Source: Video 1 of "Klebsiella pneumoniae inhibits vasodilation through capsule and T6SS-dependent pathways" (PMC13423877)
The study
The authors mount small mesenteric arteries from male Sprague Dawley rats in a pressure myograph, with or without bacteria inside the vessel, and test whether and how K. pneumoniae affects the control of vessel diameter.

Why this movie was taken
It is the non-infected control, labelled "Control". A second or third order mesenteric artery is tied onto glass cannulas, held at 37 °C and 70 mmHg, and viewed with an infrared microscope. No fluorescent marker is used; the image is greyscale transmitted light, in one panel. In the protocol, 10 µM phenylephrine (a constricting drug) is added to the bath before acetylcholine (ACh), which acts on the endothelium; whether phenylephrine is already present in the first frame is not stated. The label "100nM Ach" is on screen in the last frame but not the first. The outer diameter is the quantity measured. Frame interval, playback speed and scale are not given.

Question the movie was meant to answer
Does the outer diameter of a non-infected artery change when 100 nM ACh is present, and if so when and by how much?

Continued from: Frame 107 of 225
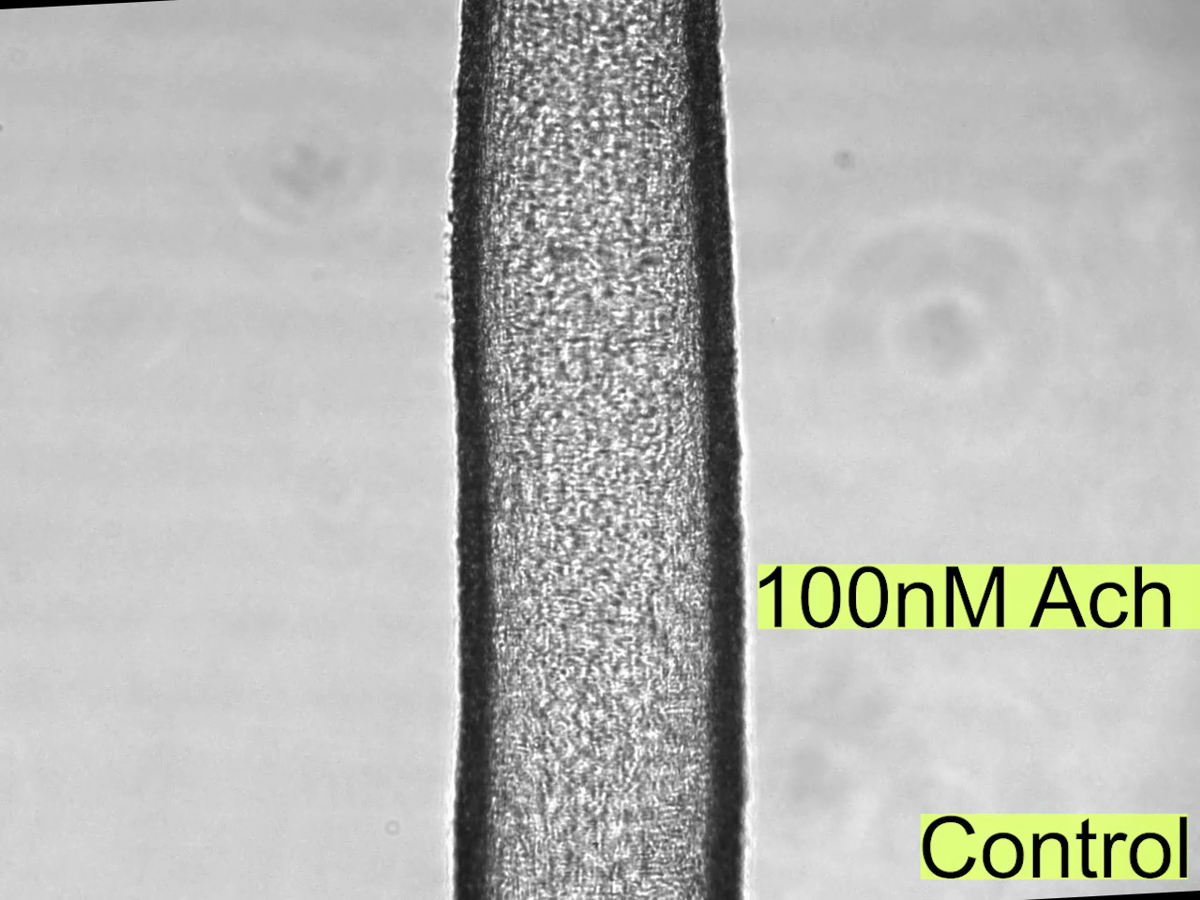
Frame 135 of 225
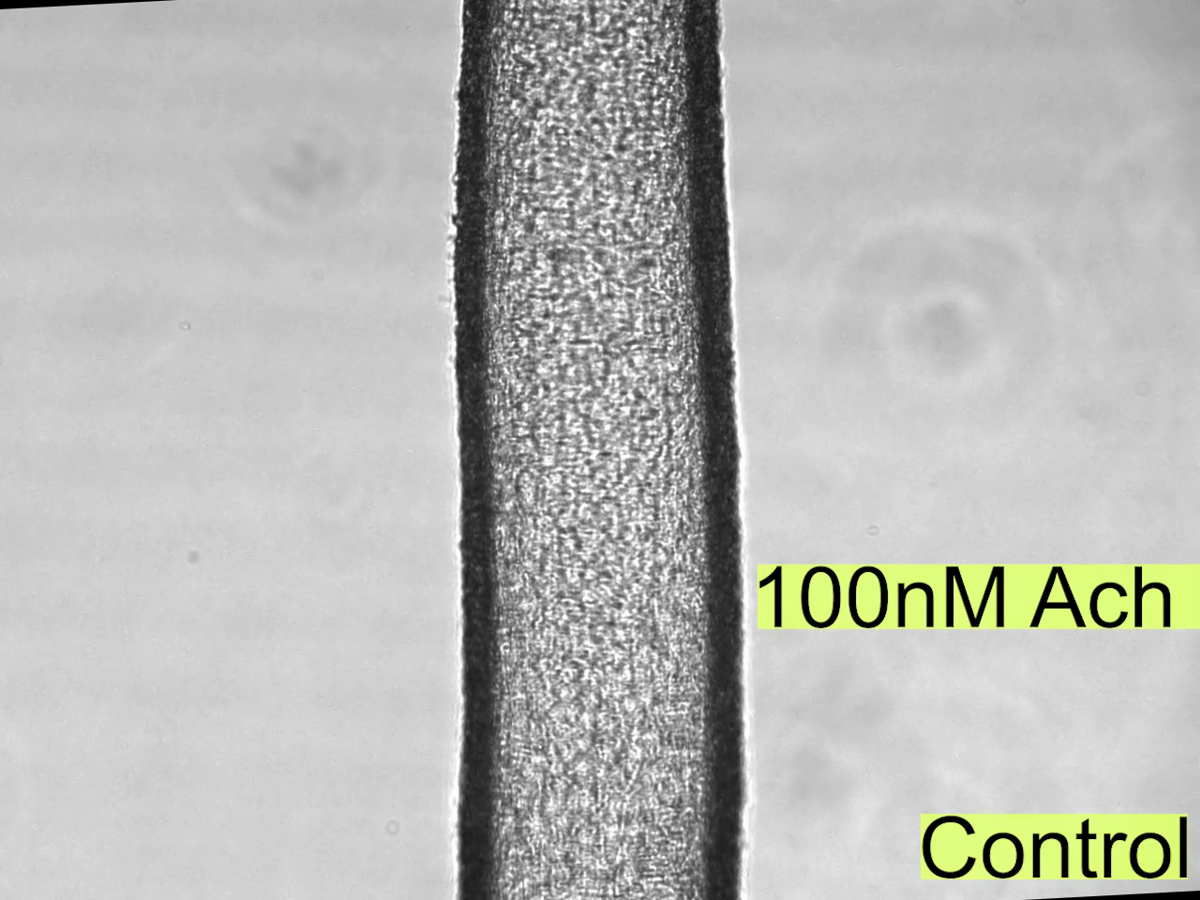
The artery holds its full dilation until about frame 121, then its muscle begins to regain a little tone. Outer diameter is flat within about half a percent from frame 107 to 121, at about 65% above frame 57. It then slips by nearly 2% by frame 135, with a brief pause near frames 130 to 133, leaving the vessel about 62% wider than at frame 57. The loss is small but one-way, and plateau fluctuations were far smaller, so it probably marks real shortening of the muscle.

Phenylephrine, if present as I suspect, would still be driving the muscle to contract. During the flat phase the endothelium was therefore probably still releasing nitric oxide and hyperpolarizing the muscle enough to prevail. The slip suggests that this brake is starting to weaken, through muscarinic receptor desensitization, ACh breakdown or a lower ACh level, none of which diameter can separate. Without a frame interval, I cannot say how long the plateau lasts in real time.

The earlier swings in calibre have not returned, so vasomotion remains suppressed, or too small to see in a wall stiffened by stretch.

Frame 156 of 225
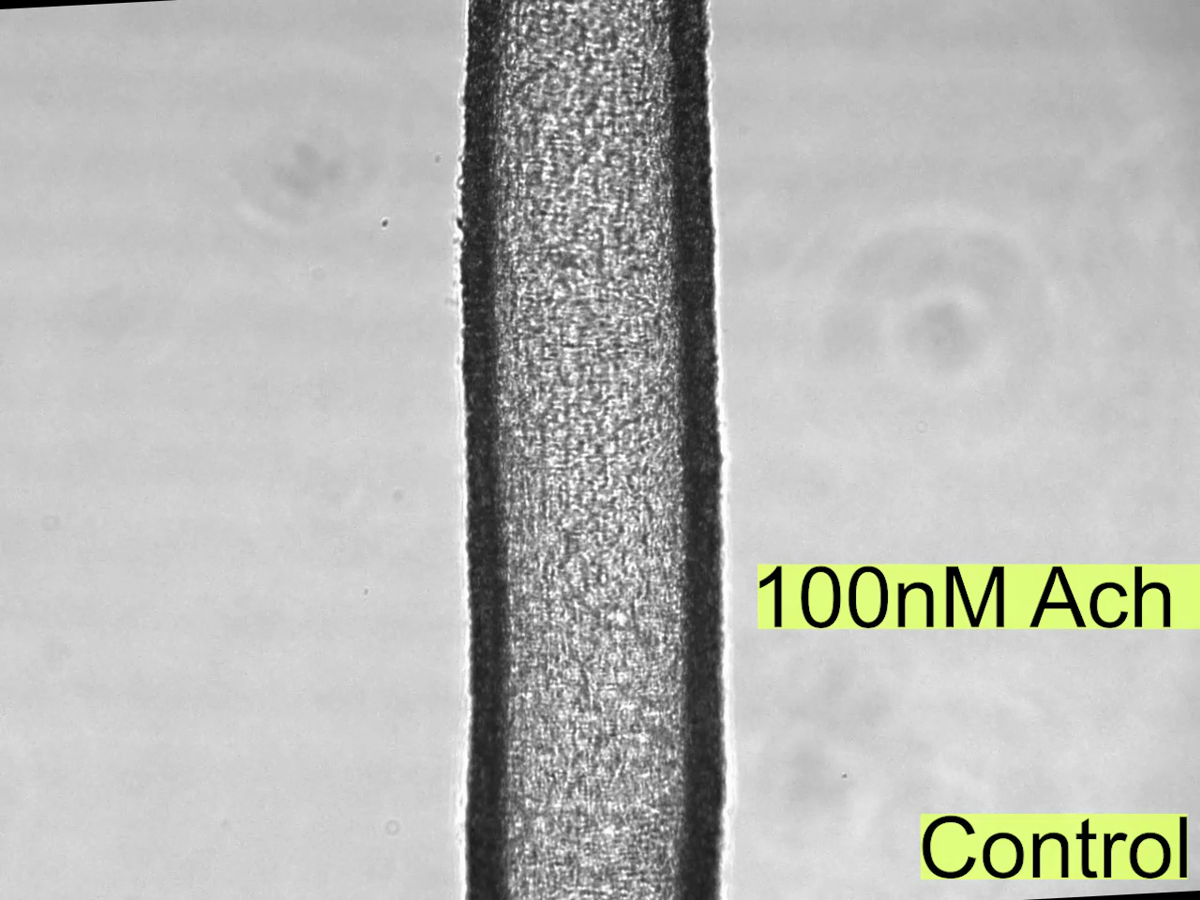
The artery is now clearly regaining tone: its smooth muscle is shortening again and pulling the wall inward against the 70 mmHg inside. Outer diameter falls gradually, without a clear reversal, by about 9% between frames 135 and 156. This brings the total loss to roughly a quarter of the dilation but leaves the vessel nearly half again as wide as at frame 57. The lumen narrows proportionally more, by about 14%, and each wall looks slightly thicker, as expected when a fixed volume of muscle shortens around the circumference. This continues and speeds up the slip that began before frame 135.

The whole visible segment narrows together, far more slowly than it opened, and no oscillation is evident. The endothelial calcium signal is probably waning, through muscarinic receptor desensitization or loss of ACh, so nitric oxide and hyperpolarization oppose any remaining phenylephrine drive less strongly. Unmarked washout of ACh, or a slow fall in pressure, could also narrow the vessel.

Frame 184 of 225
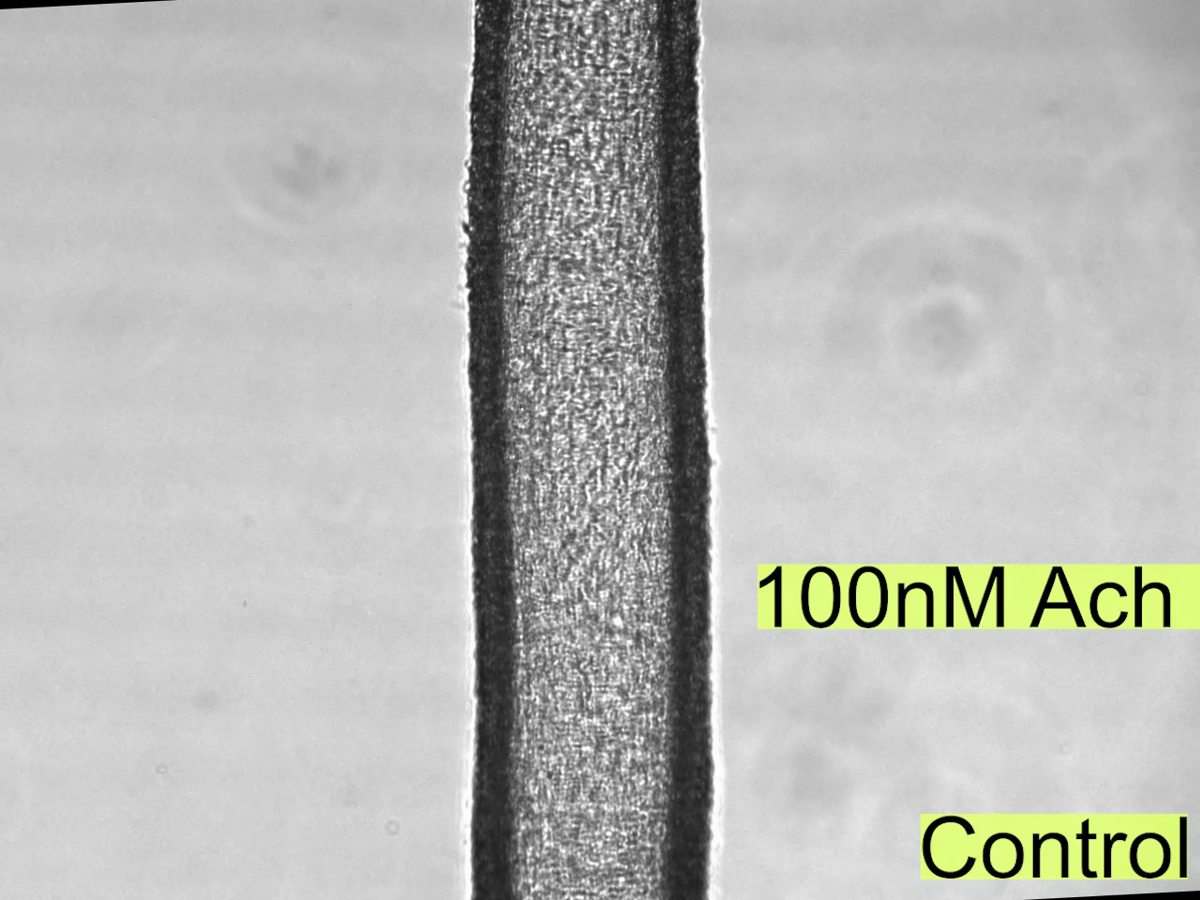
The artery keeps regaining tone, but haltingly: its smooth muscle nearly stops shortening from about frame 158 to 169, then resumes. Outer diameter falls by about 7% between frames 156 and 184. Little more than 1% of that comes during the shelf, most of the rest after it, with no clear reversal. The vessel is left about 38% wider than at frame 57, so roughly two-fifths of the peak dilation is now lost. The lumen narrows by about 12% and each wall thickens, while the estimated wall cross-section changes little, as expected for muscle shortening rather than wall swelling.

Tone returns more slowly overall than between frames 135 and 156, so the muscle is probably drifting toward a new balance between weaker endothelial relaxation and remaining constrictor drive; the shelf may be a time when the two nearly matched. The vessel is back near its frame-71 width, but no oscillation is evident. That favours vasomotion being suppressed by lingering hyperpolarization or nitric oxide, rather than hidden by wall stretch alone. Continued ACh exposure, with a fading response, and unmarked washout would still look alike.

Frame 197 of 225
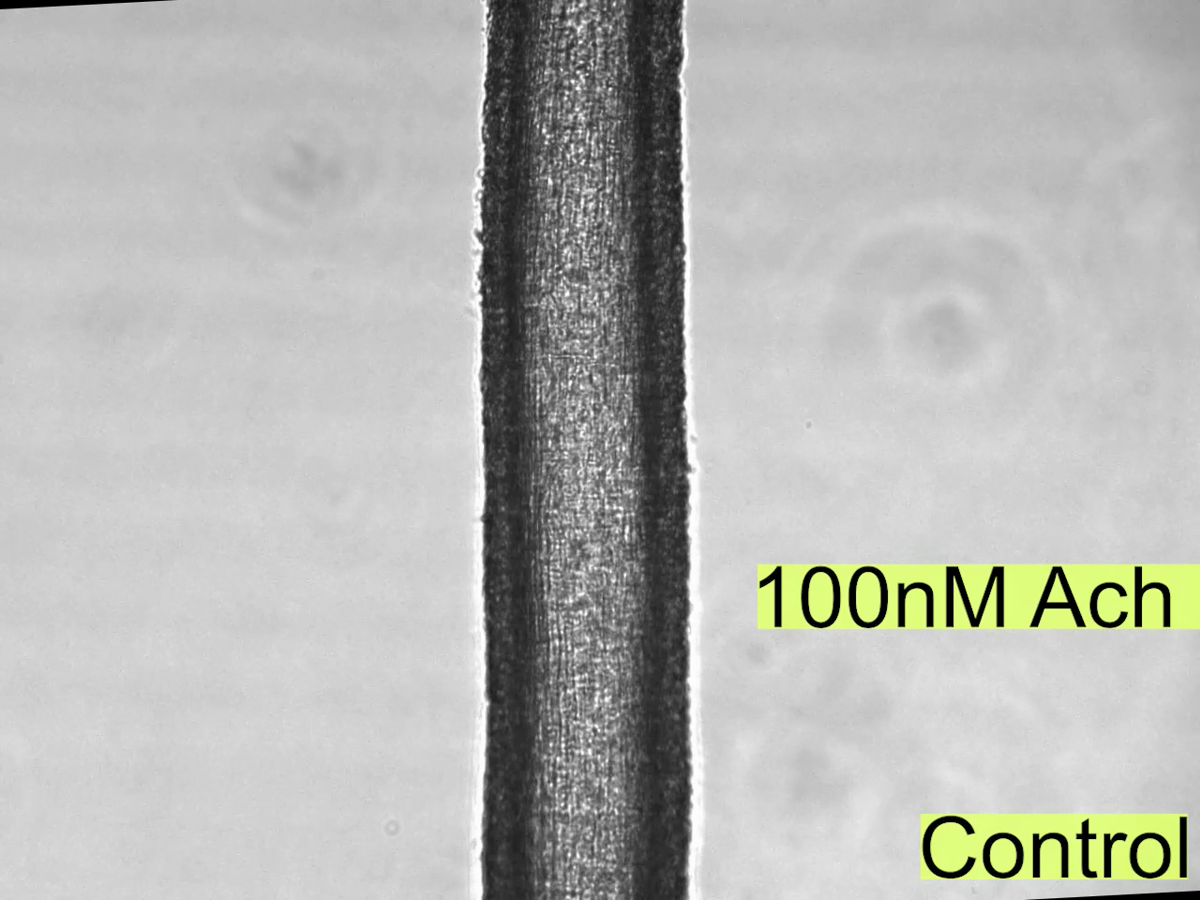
The artery has abruptly regained tone: its muscle shortens hard between frames 195 and 197, after a slow drift that had started to waver. Outer diameter slips about 4% up to frame 195, but with a small dip at frame 193 and a rebound of about 1% by 195, the first clear reversal since the plateau. It then falls about 10% within two frames, leaving the vessel about 20% wider than at frame 57, so some 70% of the peak dilation is gone. This weakens my frame-184 idea of a gentle drift to a new balance.

The lumen narrows by roughly a third since frame 184 while the walls thicken at nearly constant estimated cross-section. The lengthwise lines reappear, supporting the reading of them as elastic lamina refolding.

So sharp and uniform a contraction suggests the coupled muscle cells depolarized together, opening calcium channels as endothelial hyperpolarization fell below what was needed to restrain phenylephrine drive. With the small swing just before it, it looks like an early, large stroke of returning vasomotion, which would reverse, but lasting constriction, unmarked washout or a pressure drop remains possible.

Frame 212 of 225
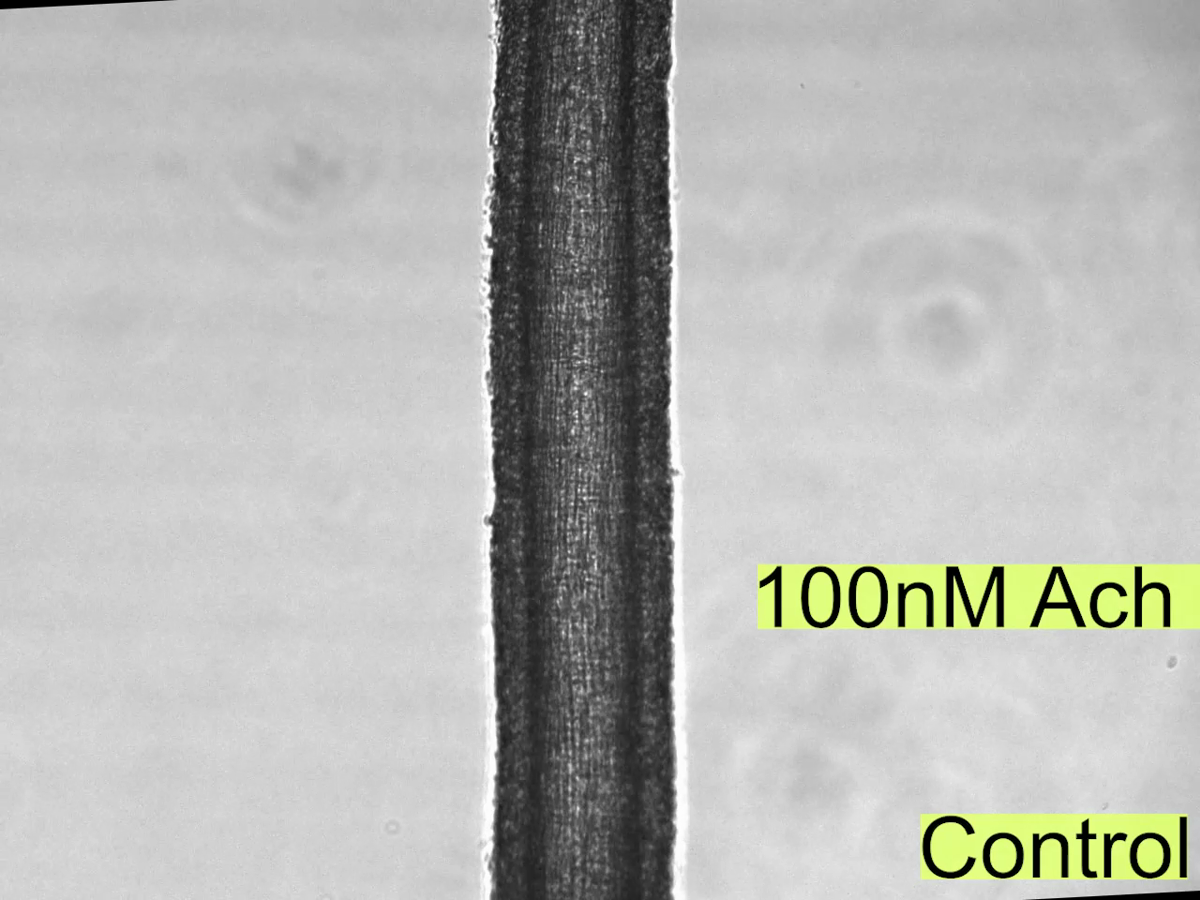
The artery is regaining its starting tone in rhythmic strokes, as large-amplitude vasomotion returns. The muscle eases at frames 199, 202, 205, 208 and 211 and tightens again after each, about once every three frames. Each tightening narrows the vessel by about 7 to 9% and each easing gives back 5 to 6%, so diameter ratchets downward. At frame 212, a narrow phase, it is only about 5% wider than at frame 57, so roughly nine-tenths of the peak dilation is gone.

These repeated rebounds strongly support my suggestion that vasomotion was returning, and a simple steady fall in pressure would not explain them. The strokes are larger than the swings before ACh and come slightly faster. Coupled muscle cells are probably cycling in membrane potential and calcium again while the endothelial brake fades, letting suspected phenylephrine drive prevail a little further with each cycle. Over the interval the lumen narrows by about a quarter to a third and lengthwise elastic-lamina folds sharpen, as expected from contraction.

The ACh label remains, but unmarked washout or ACh loss could still explain the recovery as well as receptor desensitization.

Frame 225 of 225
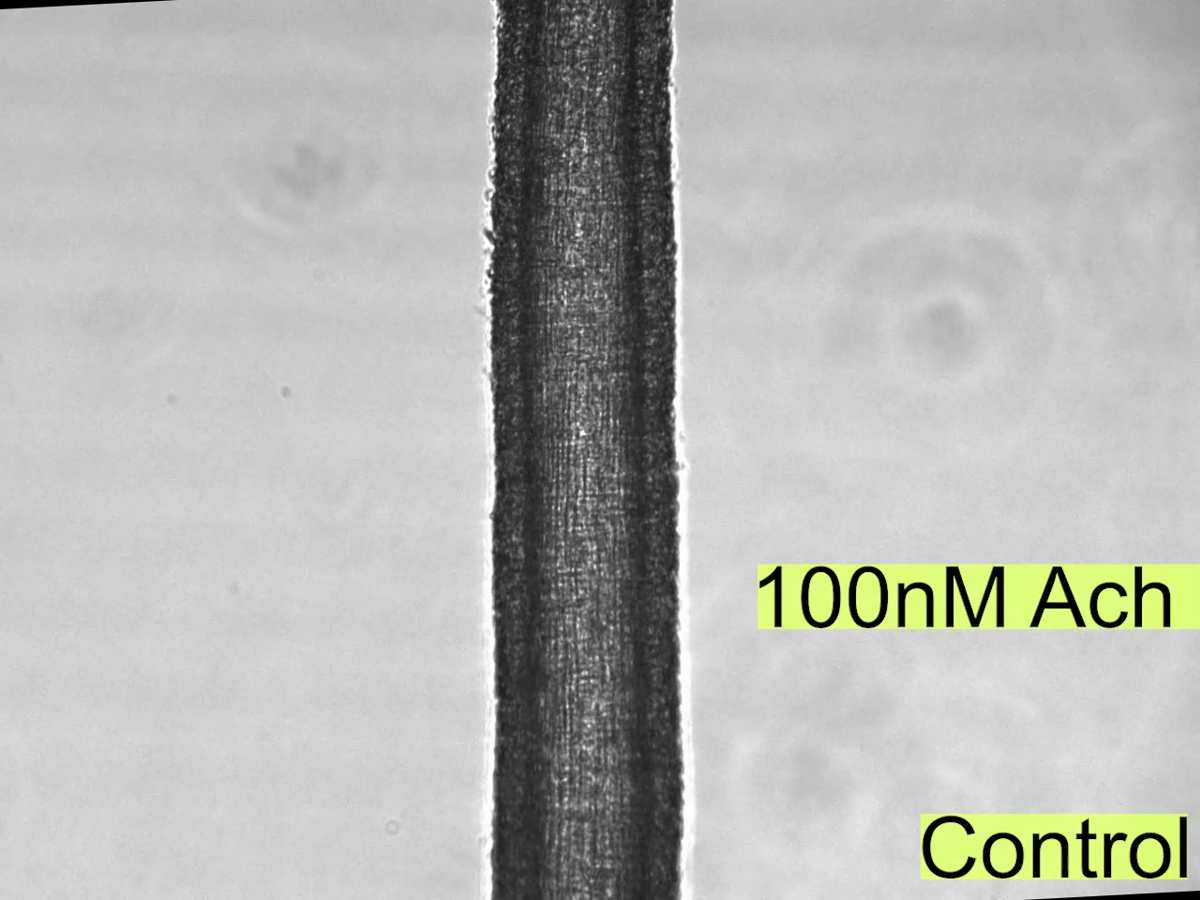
The artery continues its vasomotion, with its muscle tightening and easing around a nearly restored tone. It is wide at frames 214, 216, 219, 222 and 225 and narrow at 215, 218, 220 to 221 and 223, a cycle of roughly 2.7 to 2.9 frames with swings of about 5 to 6%. The lumen follows, and both edges move together along the segment. These reversals support the vasomotion reading in the last note, so muscle cells are probably again coupled in cycles of calcium and membrane potential. The rhythm is faster than the 3.5 frames before ACh, which a fixed pressure cycle would not readily explain, although a changing one could.

The vessel now swings between about 1 and 8% wider than at frame 57, with a slight downward drift, so it overlaps its pre-ACh range but keeps a trace of relaxation.

This non-infected artery therefore dilated strongly but transiently: onset near frame 65, a peak about 65% wider at roughly frames 97 to 121, then near-complete recovery. The endothelium could signal, and the muscle could both relax and contract again; why the response ended remains unresolved.

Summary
A small mesenteric artery sets its calibre by balancing internal pressure (70 mmHg) against contraction of the circumferential smooth muscle in its wall. ACh is known to act on the endothelium, which relaxes the muscle through nitric oxide and spreading hyperpolarization; this movie shows only the mechanical result. The artery began constricted, thick-walled and narrow, cycling by about 5% every 3.5 frames, probably vasomotion on suspected phenylephrine tone. The ACh label began to fade in at frame 59, and the cycling almost stopped at frames 62 to 64. Dilation started at frame 65, was fastest through frame 67, then slowed to a plateau about 65% wider than at frame 57 (close to the baseline mean), from roughly frames 97 to 121. The wall thinned as the lumen opened, as expected of stretching muscle. Tone then returned slowly, with a shelf near frames 158 to 169, until a 10% stroke at frames 195 to 197. From there it recovered in repeated strokes about every three frames. By frame 225 the artery was still cycling, at about 1 to 8% above its frame-57 width.

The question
Yes: this non-infected artery dilates strongly but transiently after the 100 nM ACh label appears. Frames 1 to 64 give the constricted baseline, frames 65 to 67 the onset, frame 107 the plateau (about 65% wider than frame 57), and frames 135 to 225 the recovery. The change far exceeds the baseline swings of 2 to 3% either side of the mean. The movie answers clearly whether and by how much, in relative terms. It answers when only partly: without a frame interval or scale, timing is in frames and size in percent, and the label may not mark drug arrival. It is one vessel, without an ACh-free time control, so cause is inferred, and alone it says nothing about infection.

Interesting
1. The dilation fades while the ACh label stays on. Receptor desensitization, ACh breakdown or unmarked washout could explain this. I am confident of the recovery, not the cause. In the study's calcium movie, the control vessel's signal rises modestly after 100 nM ACh, then returns almost to baseline within about 200 s, which fits a waning endothelial signal. In its 1 µM control movie the vessel roughly doubles its diameter and stays dilated to the end, so fading may depend on dose, though the time scales may differ. Adding fresh ACh or using the cholinesterase-resistant agonist carbachol, with endothelial calcium and diameter recorded together, would separate these.

2. The rhythm pauses just before dilation, vanishes in the dilated artery (fluctuations below 0.1%), and returns as strokes that are larger and slightly faster than before. Muscle cells may resynchronise once membrane potential crosses a threshold. I am fairly confident of the vasomotion reading, since the rhythm changes with the vessel's state; a changing pressure cycle could still mimic it, and a few frames per cycle could disguise a faster rhythm. Pressure logging with membrane-potential or muscle calcium recording, with gap-junction or potassium-channel blockers, would test this.

3. Lengthwise lines over the lumen fade on dilation and return on contraction, suggesting that the internal elastic lamina unfolds and refolds. I am moderately sure, since focus shifts contribute. Imaging elastin autofluorescence through a dilation, and in calcium-free solution, would test it and show how near the plateau lies to the passive limit.

